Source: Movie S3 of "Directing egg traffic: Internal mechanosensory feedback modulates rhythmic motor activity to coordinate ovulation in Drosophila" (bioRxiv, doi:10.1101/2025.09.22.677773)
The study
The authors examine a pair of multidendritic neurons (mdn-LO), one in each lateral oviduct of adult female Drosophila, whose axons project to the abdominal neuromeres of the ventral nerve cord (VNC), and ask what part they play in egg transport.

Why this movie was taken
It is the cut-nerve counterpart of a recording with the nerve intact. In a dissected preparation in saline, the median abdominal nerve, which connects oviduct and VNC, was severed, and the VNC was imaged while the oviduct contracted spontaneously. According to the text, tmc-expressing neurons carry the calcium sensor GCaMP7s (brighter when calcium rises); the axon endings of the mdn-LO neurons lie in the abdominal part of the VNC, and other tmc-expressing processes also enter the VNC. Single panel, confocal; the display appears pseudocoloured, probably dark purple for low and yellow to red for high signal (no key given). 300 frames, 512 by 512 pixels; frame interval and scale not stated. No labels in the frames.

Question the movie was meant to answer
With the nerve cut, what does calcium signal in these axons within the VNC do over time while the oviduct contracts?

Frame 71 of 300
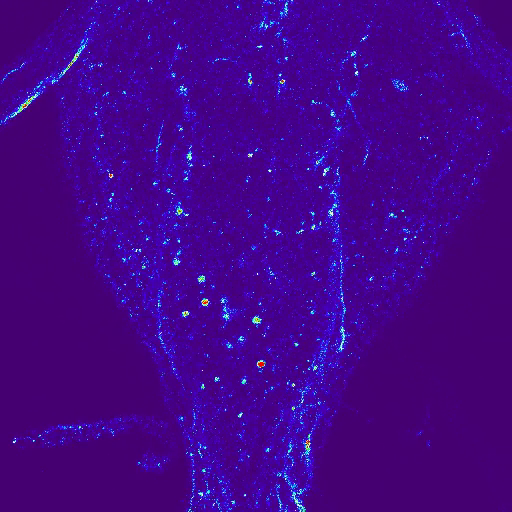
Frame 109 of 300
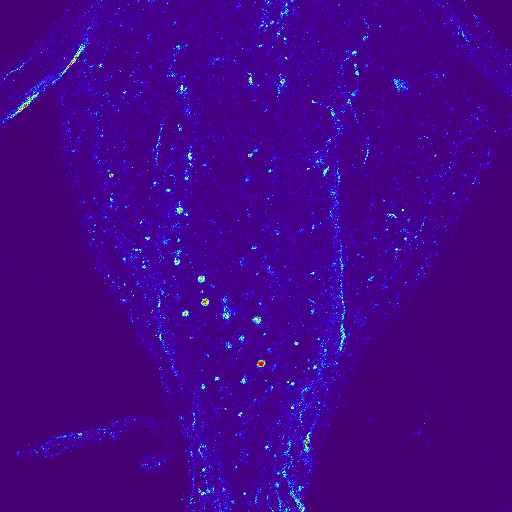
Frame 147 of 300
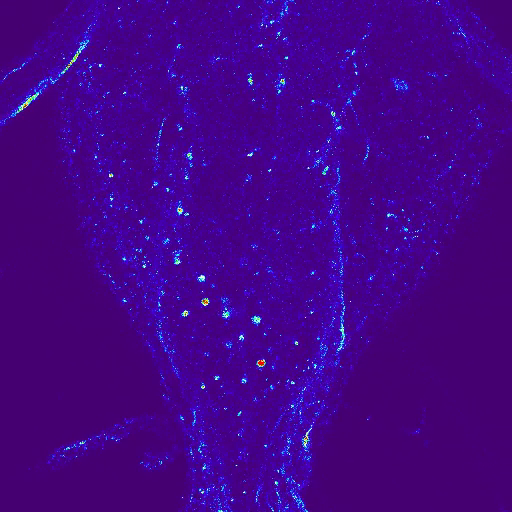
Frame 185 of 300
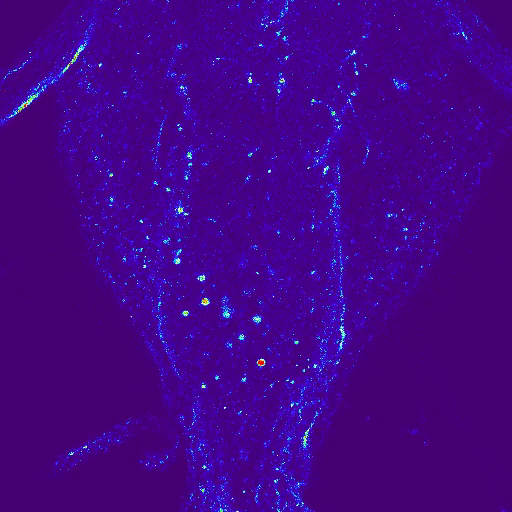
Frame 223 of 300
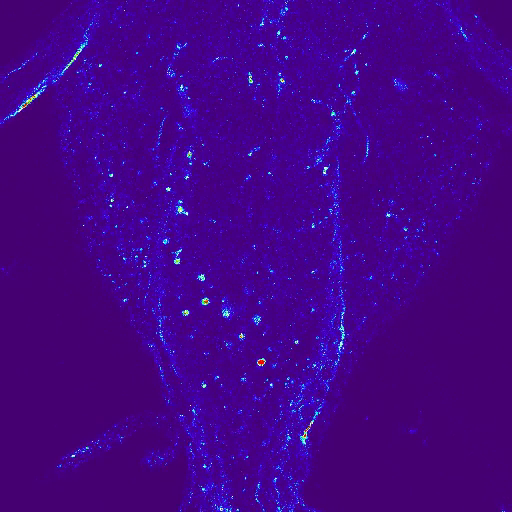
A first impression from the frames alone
One axon or small bundle has repeated one-sided calcium bouts although the oviduct nerve is cut. Seen: the branch and tract puncta step up at about frames 41-43, drop by 109, and step up again at about 234-237, each time by roughly 40% (estimates from the notes). The fibre back to the narrow end rises with them, while flanking fibres and the opposite tract do not. The same set of processes is recruited both times. Established: calcium entry during spiking brightens GCaMP. Inference: the cord keeps a source of activity that does not need spikes from the oviduct. It could be central drive onto the terminal, another tmc-expressing afferent whose nerve is intact, or a severed stump firing by itself. The background predicts a loss of activity and does not mention this remainder.

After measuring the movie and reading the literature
Calcium bouts remain in a cut-nerve control
In one recording meant to show that oviduct sensory endings in the fly nerve cord are quiet once their nerve is cut, a branched ending on one side brightens twice by about 60-70%; the paper's own graph shows both steps at about 10%, while its text reports no activity, and neither the cause nor the identity of the ending is known.

What cannot be tested comes first. There is one cut-nerve movie, with no red marker, no z-stack, no single-cell label, no view of the cut or of the oviduct. The cause of the signal and the identity of the cell therefore stay open.

What is seen is firm. On the right side of the cord a branched process, made of tract puncta and a medial crossing branch, brightens around frame 42, holds a plateau, falls near 108, flickers until about 147 and brightens again near 235. Both of two named steps hold. Pixels chosen from one event rise 57-67% in the other, and none of 574 null comparisons comes close. Bright neighbours change by 4-5%, and the pattern of nearby bright structures stays as constant as at other times, so a focus shift is unlikely. The fibre toward the posterior end joins clearly in event 1 but only weakly in event 2, and the opposite tract has a small slow rise of its own.

The intact-nerve Movie S2 has five events, all one-sided, with similar branching and waveform. Averaged over a box, the two cut-nerve events (10.5% and 11.9%) lie within the range of those five (6.5-20%), although boxes and preparations differ. S2 has more events and on both sides, so the cut may well have reduced activity. S2 also shows different pixel sets on the same side in different events, which suggests more than one tmc unit there, whereas the paper places one tmc-positive mdn-LO neuron in each oviduct. The active process need not be mdn-LO.

The paper plots this signal. The right-axon trace of Fig. 4D'' steps up by about 0.1 at the two expected times, yet the legend says no activity is detected and the text uses the result against local interactions. Its outlined strip misses most of the medial branch; my approximation of it turns a 61-75% change into 5-6%.

Four drivers are about equally likely: another tmc afferent, central drive or neuromodulation, a spared axon, and a self-firing stump. Octopamine excites these axons after the same cut, which favours a central route, but that response looks broad. ATP failing to excite ILP7 cells after the cut (n=3) does not support effective output from severed endings.

The claim kept is narrow: in one of one cut-nerve movie, activity in tmc processes was reduced at most, not abolished. Injury firing is a known kind of event. Dye-checked cuts in several animals, with mdn-LO labelled alone and tetrodotoxin added, would decide.

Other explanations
All drivers are inferred; no test separates 1-4.
1. Another tmc afferent than mdn-LO, about 0.25. For: many tmc processes in the cord (Fig. 2 supp. 1; Fig. 5A-C); more than one pattern per side in S2. Against: Fig. 2D shows no tmc in other parts of the reproductive tract, and removing the cuticle probably cut many other roots (inference).
2. Central drive or neuromodulation of the terminal, about 0.25. For: octopamine raises calcium in these axons after the same cut. Against: that response looks broad; GRASP found no ILP7 or tdc2 synapse onto mdn-LO.
3. Incomplete cut or a spared axon, about 0.2. For: one side only, waveform like S2. Against: the Methods say severed; the cut is not in view.
4. Severed stump firing by itself, about 0.2. For: plateau, abrupt offset, re-bursts; injury hyperexcitability is known. Against: bath ATP on P2X2-expressing tmc neurons did not excite ILP7 cells after the cut (n=3, Fig. 5L), which does not support effective output from severed endings.
5. Focus or display, about 0.05. Against: focus proxy, flanks, off-on-off. A process outside the cord moves at frames 29-35, before step 1 but not before step 2.
Other, about 0.05.

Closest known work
Nearest opened: the source preprint itself (10.1101/2025.09.22.677773, no PMC id). Same recording, both steps plotted in Fig. 4D'', called no activity. Left as new: that the small steps are a localized 60-70% change in the same branched arbor both times, diluted by the region, resembling intact-nerve events.
- PMC8706492 (passages opened): axotomy review; injured neurons can become hyperexcitable and burst, stumps can still conduct. Other animals; no isolated fly sensory terminal in the passages read.
- PMC3264548 (passages opened): fly larval sensory neurons, calcium rise within seconds of laser injury, measured at the soma; not repeated bouts in central endings.
- PMC3396843 (passages opened): ppk neurons on lateral oviducts and about 30 on the uterus; anatomy.
- PMC13009157 (passages opened): calcium in fly leg hair-plate axons in the cord during limb movement; nerve not cut.
- PMC5105942 (search abstract only): afferent depolarization can evoke spikes; computer simulation and dynamic clamp.
- PMC13070307 (presynaptic inhibition of fly leg proprioception): could not be opened.

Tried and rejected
- xy motion, duplicate frames: rejected. Focus: made unlikely by the proxy, not excluded.
- Selection of pixels by the event itself: rejected by held-out masks, 0 of 574 null pairs as large.
- Global brightening: rejected.
- 'The fibre rises with them': kept for event 1, weak in event 2.
- 'Opposite tract silent': narrowed; small slow rise at frames 55-70.
- 'One axon': not shown; S2 suggests several units per side.
- Conduction direction: onsets differ by 1-2 frames, no direction.
- Link to oviduct contraction: oviduct not in view. Movement beside the cord precedes event 1 only.
- ILP7 rhythm: three re-bursts, too few.

